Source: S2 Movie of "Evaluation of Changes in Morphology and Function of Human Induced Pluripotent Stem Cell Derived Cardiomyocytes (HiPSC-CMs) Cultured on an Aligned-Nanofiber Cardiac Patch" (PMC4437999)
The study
The authors culture cardiomyocytes derived from human induced pluripotent stem cells (hiPSC-CMs, bought from Cellular Dynamics) on a sheet of aligned, biodegradable PLGA nanofibers intended as a cardiac patch. They compare their structure, calcium cycling, electrical properties and beating with those of the same cells on standard flat culture plates. Both surfaces are coated with gelatin.

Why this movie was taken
It is the nanofiber half of a pair; S1 Movie shows cells on a flat plate. Live hiPSC-CMs are filmed 2 weeks into culture on aligned nanofibers, with a 20X label for magnification, to look at their activity without pacing. It is a single panel with red signal on black. The caption does not name the red label; the paper uses a red MitoTracker dye for mitochondria in living cells, but whether it was used here is unsure. No clock or scale bar is visible in the frames supplied, and the frame interval is not stated. Many of the file's frames are duplicates (597 frames, about 146 distinct).

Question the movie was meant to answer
Do the cells on aligned nanofibers move on their own, and if so, how does movement in different parts of the field relate in timing and direction?

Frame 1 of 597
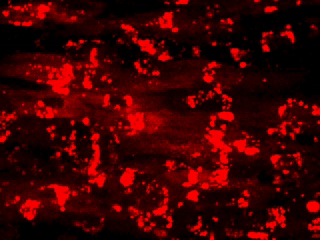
These human iPSC-derived cardiomyocytes have had two weeks to spread and connect on aligned nanofibers, which should steer their long axes and myofibrils in one direction. Cells of this type usually beat without pacing: spontaneous membrane depolarization opens L-type calcium channels, calcium entry triggers further release from the sarcoplasmic reticulum, and actomyosin shortens the sarcomeres until calcium is cleared. Gap junctions can pass the depolarization to neighbours, so a coupled sheet contracts nearly together, while poorly coupled cells keep their own rhythms. The movie tests which applies here, and whether shortening follows the fibers.

The cell layer already looks oriented: faint, diffuse signal runs in long parallel bands, probably elongated cell bodies lying along the fibers, although dye held by the fibers themselves could contribute. The label is concentrated in puncta and large clumps, some ringing dark, rounded spaces that may be nuclei. That would fit mitochondria gathered around nuclei if this is MitoTracker, but the dye is unconfirmed, and the coarsest clumps could be rounded cells, debris or dye aggregates. Either way, the clumps can act as markers carried by the contracting cytoplasm. One frame cannot show whether the cells are relaxed or mid-beat, so contraction and coupling remain open.

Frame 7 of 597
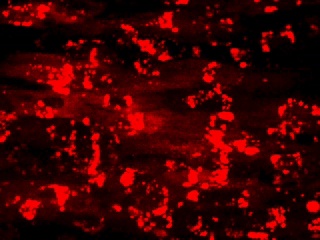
Most of the cardiomyocyte layer is still at rest, but cells on the left flank have just begun to move. Through frame 5 the labelled clumps keep their positions and spacing everywhere. By frame 6 a clump in the left-edge cells has shifted outward along the fibers, while a large clump farther in, above the left-centre, has shifted the opposite way. Both shifts are under half a pixel, but stillness between other frames is tighter than that. The diffuse cytoplasmic signal does not change measurably.

The simplest reading is that the sheet is leaving a pause between beats: calcium has probably been returned to the sarcoplasmic reticulum or pumped out, leaving most sarcomeres relaxed, and the first tension is now reaching the left-hand cells. Movements this small could also be cells pulled by a contraction outside the field, and they say little yet about coupling. With many frames duplicated and the interval unknown, the pause cannot be timed. Frames 1 to 5 provide a resting reference for judging any later displacement.

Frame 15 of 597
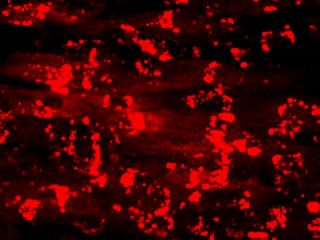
The cardiomyocytes now move without pacing: the layer lengthens in one zone and shortens in another. The stroke is plain by frame 10 and larger by 14. Left-edge cells move most, nearly four pixels outward; clumps a little farther in follow by about 1.5, and right-of-centre clumps go one to two pixels the other way. Movement on the left follows the fibers, but lower centre and right-of-centre cells also slide across them, some at about 40 degrees. Opposite directions argue against stage drift, which would carry everything one way.

Tissue from the left edge to the left-centre is stretched, by about 5% at the edge, whereas right-of-centre cells shorten by a similar amount between neighbouring clumps. Probably those right-of-centre cells are contracting as calcium activates their myofibrils, while the left-hand cells are pulled by something beyond the field, since they lengthen right up to its margin. The large clump above the left-centre, first drawn rightward, has now reversed leftward, so the balance of pull changes within the stroke. The opposing motions overlap in time, but passive pulling could contribute, so electrical coupling is not yet shown.

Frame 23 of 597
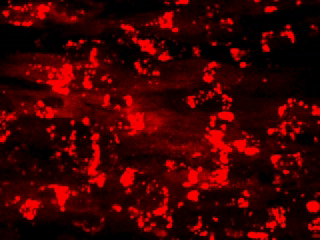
The cardiomyocyte layer has reversed its movement, so the earlier displacement was part of a back-and-forth excursion, as expected of spontaneous beating. Clumps in the right-of-centre cells slide back toward the left, while the left-hand cells move toward the right, farthest at the left edge. Between them, clumps near the middle shift less, so the stretched left-centre tissue shortens along the fibers from both sides. Roughly a third of the displacement remains at frame 19, and by frame 23 the clumps are almost where they were at frame 1; much of the upper-left tissue stays nearly still throughout.

Returning to the starting shape favours relaxation: calcium is probably being cleared, the right-of-centre myofibrils let go, and stretched tissue recoils. Active shortening in the left-centre could also draw both flanks inward, and without a calcium signal it is not excluded, but it would have to stop at exactly the original length.

The opposing directions need not mean cells are out of phase, because opposite pulls released together would give the same return. The overlapping timing therefore fits electrical coupling, but mechanical pulling alone could also produce it.

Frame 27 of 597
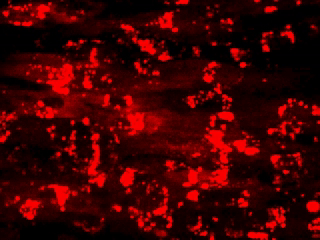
The cardiomyocyte layer is at rest: the return stroke seen up to frame 23 has finished. Clumps on both flanks of the left-centre zone keep their positions and spacing, and they match frame 1 to within about a tenth of a pixel, so no part of the layer is measurably shortening or stretched along the fibers. This suits diastole, with the myofibrils relaxed and the earlier inward slide being recoil of stretched tissue. A hold at peak shortening is unlikely, because the layer had this shape before the stroke began. The unknown frame interval and duplicate frames prevent me from timing the pause.

The diffuse cytoplasmic signal changes by only about 1% here, no more than it varies between other still frames, so it gives no evidence about calcium. Shared stillness does not by itself show electrical coupling; the next excursion's start would be more informative.

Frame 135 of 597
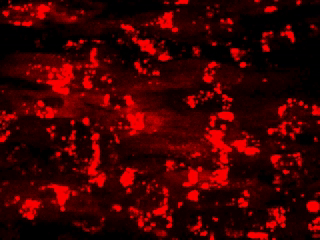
The cardiomyocytes have beaten four more times without pacing, and after each beat the layer returns to the same resting shape: at frame 135 the clumps sit where they sat at frame 27, with no sign of slippage or remodelling. The strokes begin about 27 file frames apart, and each keeps the layer more than half displaced for about nine. In the latest cycle the layer rests through frame 117, is half displaced at 118 to 121, farthest at 122 to 125, still well out at 128 and at rest by 131.

This brief excursion between longer rests suggests that the outward stroke is active shortening, after calcium release, and that the return is relaxation with elastic recoil.

The left-hand countermotion recurs in every beat and is the largest movement in the field, nearly four pixels at the left edge. Left-edge and right-of-centre cells move out and back within the same sampled window. That fits coupled activation of two pulling zones, the left one probably beyond the field margin, though one zone triggering the other mechanically could do the same.

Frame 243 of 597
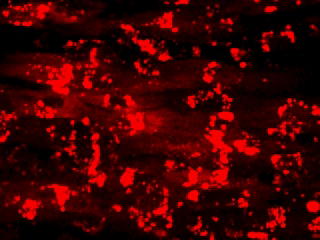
The cardiomyocytes complete four more beats with the same mechanical pattern, and the layer still relaxes to the same resting shape. Clumps at frame 243 sit where they did at frame 135, so the repeated shortening has not detectably loosened attachments or rearranged the tissue.

In the latest beat, the layer rests through frame 224, is barely displaced at 225 to 229, fully displaced from 230 to 237, mostly recoiled at 239 and at rest by 243. This matches the earlier cycles: a short contraction between longer rests, with the same directions each time. A stable pacemaker focus and activation route probably explain that repeatability, although fixed adhesions and fiber alignment could also set the direction.

The diffuse signal does not brighten across the layer with the stroke; it rises slightly in some places and falls in others as tissue moves, so the label shows no sign of reporting calcium. Clumps lower in the moving region shift farther than those above, but within the same brief window. That again fits coupling without excluding passive pulling.

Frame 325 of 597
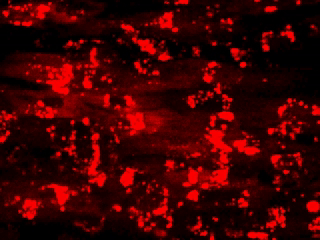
The cardiomyocytes keep up a regular spontaneous beat, with three more strokes since frame 243. In the latest cycle the layer rests through frame 307, is about a quarter displaced at 308 to 311, fully displaced by 315, still nearly so at 318, mostly recoiled at 321 and at rest by 325. All twelve strokes so far start between about 26.5 and 28 file frames apart, with none missing. This suggests one steady pacemaker rhythm, with slow diastolic depolarization setting the long rest and calcium release and clearance setting the brief stroke.

At rest, the clumps at frame 325 match those at 243, so the fibers and adhesions still return the layer to the same shape.

Clumps lower in the moving region again shift farther than those above, probably because force or tethering differs locally. Both move within the same sampled window, which fits coupling, but any one beat is sampled too coarsely to resolve a conduction delay, and passive pulling is not excluded.

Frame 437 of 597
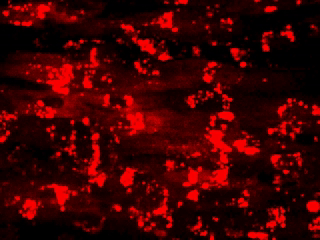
The cardiomyocytes hold the same spontaneous rhythm and resting shape through four more beats. In the latest cycle the layer rests through frame 419, is already well over half displaced by 423, farthest at 427, half back at 430 and at rest by 433. The period averages 27.4 file frames, with no detectable slowing, missed beat or extra beat. That suggests a stable pacemaker and calcium handling that recovers fully during each rest.

At rest, the clumps at frame 437 match those at 325, so repeated loading has not visibly loosened adhesions or remodelled the layer.

Near the peak, the clumps lower in the moving region again travel several times farther than those above, which barely move. Clumps just to their right along the fibers also barely move, so the cells between shorten by about 5%; this is probably one place where myofibrils contract actively. Other cells may pull less or be more tethered; the persistent pattern suggests fixed local mechanics rather than shifting activation sites. The motion shares one window, but coupling remains an inference.

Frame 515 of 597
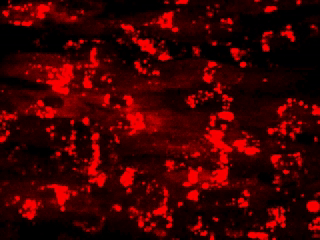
The cardiomyocytes have kept their beat and their resting shape through three more strokes. Clumps and puncta at frame 515 match those at 437, so these further rounds of loading have not visibly loosened adhesions or rearranged the cells.

In the latest cycle the layer rests through frame 501, is about two-thirds displaced by 505, farthest at 508, still nearly half displaced at 511 and at rest by 515. The long rest and brief stroke remain, probably with slow diastolic depolarization setting the interval and calcium release and clearance setting the stroke. The period stays at 27.4 file frames, and the small scatter between beats is within the sampling step.

During the stroke, one clump at the right of the moving cells pulls slightly away from its close neighbour, then rejoins it. The layer therefore strains unevenly, with small stretches being lengthened while others shorten. The shared time window still fits coupling without proving it.

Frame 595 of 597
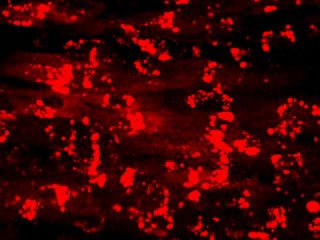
The cardiomyocytes are caught late in another unpaced beat, the third since frame 515, with the layer still partly deformed. The layer has recoiled from the previous stroke by frame 571, rests through 581, is about three-quarters displaced by 585, farthest near 591 and returning at 595 with over a third of the displacement left. The beat arrives on time for the 27.4-frame period, so the rhythm is as steady at the end as before.

Compared with rest at 515, left-hand clumps are shifted left while right-of-centre clumps are shifted right, so the tissue between is stretched along the fibers. If only the right-of-centre cells contracted, passive left-hand tissue should be drawn rightward; its opposite shift suggests a second zone pulling the other way. The left-hand cells are themselves stretched up to the field margin, so that zone probably lies beyond it. Two zones deforming in the same beat probably share activation through gap junctions, which weakens the passive-pulling explanation, though mechanical triggering remains possible without voltage or calcium recordings.

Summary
The hiPSC-derived cardiomyocytes beat without pacing throughout the movie: 22 evenly spaced strokes, one per 27.4 file frames, with none missed and no change in rate. The layer is more than half displaced for about nine file frames, a third of the cycle, and then rests. In cells of this type, slow diastolic depolarization usually sets the interval, calcium release drives sarcomere shortening, and calcium clearance lets stretched tissue recoil; none of these was measured here.

During strokes, left-hand cells shift left, up to four pixels at the field edge, and right-of-centre cells shift right by one to two. The tissue between is stretched, and so are the left-hand cells themselves. Shortening is seen mainly right-of-centre and near the right edge. About three-quarters of the movement (by squared displacement) lies along the fibers; lower centre cells also slide across them. Stroke size holds, and the resting layer creeps by only a fraction of a pixel, mostly as a shared drift, so adhesions and fibers restore it with little remodelling. Frame 595 catches it still deformed.

The flat-plate movie, packaged with the same number of frames, shows single-rhythm beats about 65 file frames apart, the last one early, also moving mainly along one direction. If both were filmed at the same rate, the nanofiber cells beat about 2.4 times faster; one field of each cannot show that the fibers cause this.

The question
The movie answers most of it. Spontaneous movement is clear. All the moving regions share one rhythm, and their directions oppose, while the upper-left tissue barely moves. Opposite directions do not mean opposite phases. Each beat has only six or seven distinct images, but overlaying all 22 resolves delays of about one file frame. Left-edge cells and the main right-of-centre cells at similar height reach half-displacement within about 1.5 file frames, some 5% of the cycle. Some less mobile clumps move later, by up to five frames. Line scanning and passive pulling could contribute to small offsets, so they are not conduction times. The left-hand pull probably comes from cells outside the field. Gap-junction coupling is likely, but mechanical coupling is not excluded: cardiac spheroids with no direct contact can synchronize through a shared movable surface (PMC8313529). A real beat rate cannot be calculated.

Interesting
1. The left-centre and left-hand tissue lengthens during strokes, by a few percent. Its cells may be weaker, later to contract, or non-myocyte. The stretch is fairly certain, its cause is not. Calcium imaging with sarcomere and fibroblast markers, in a wider field, would separate these and find the left-hand pulling zone.

2. Right-of-centre clumps lower in the field move several times farther than those above, and obliquely to the fibers. Cells may slide past one another because lateral adhesion is weak, or local tethering and myofibril direction may differ. I am fairly sure of the gradient and unsure of the cause. Strain mapping, followed by N-cadherin, connexin-43, vinculin and sarcomere staining, would test it.

3. A large clump above the left-centre is drawn about half a pixel rightward at the start of every beat, then reverses to nearly one pixel leftward; a right-of-centre clump does the mirror image more weakly. The opposing pulls therefore do not grow in exact step. A short activation delay or a slower-building contraction on one side would do this. The reversal is fairly certain, its cause is not. Faster voltage or calcium imaging together with displacement tracking would decide.

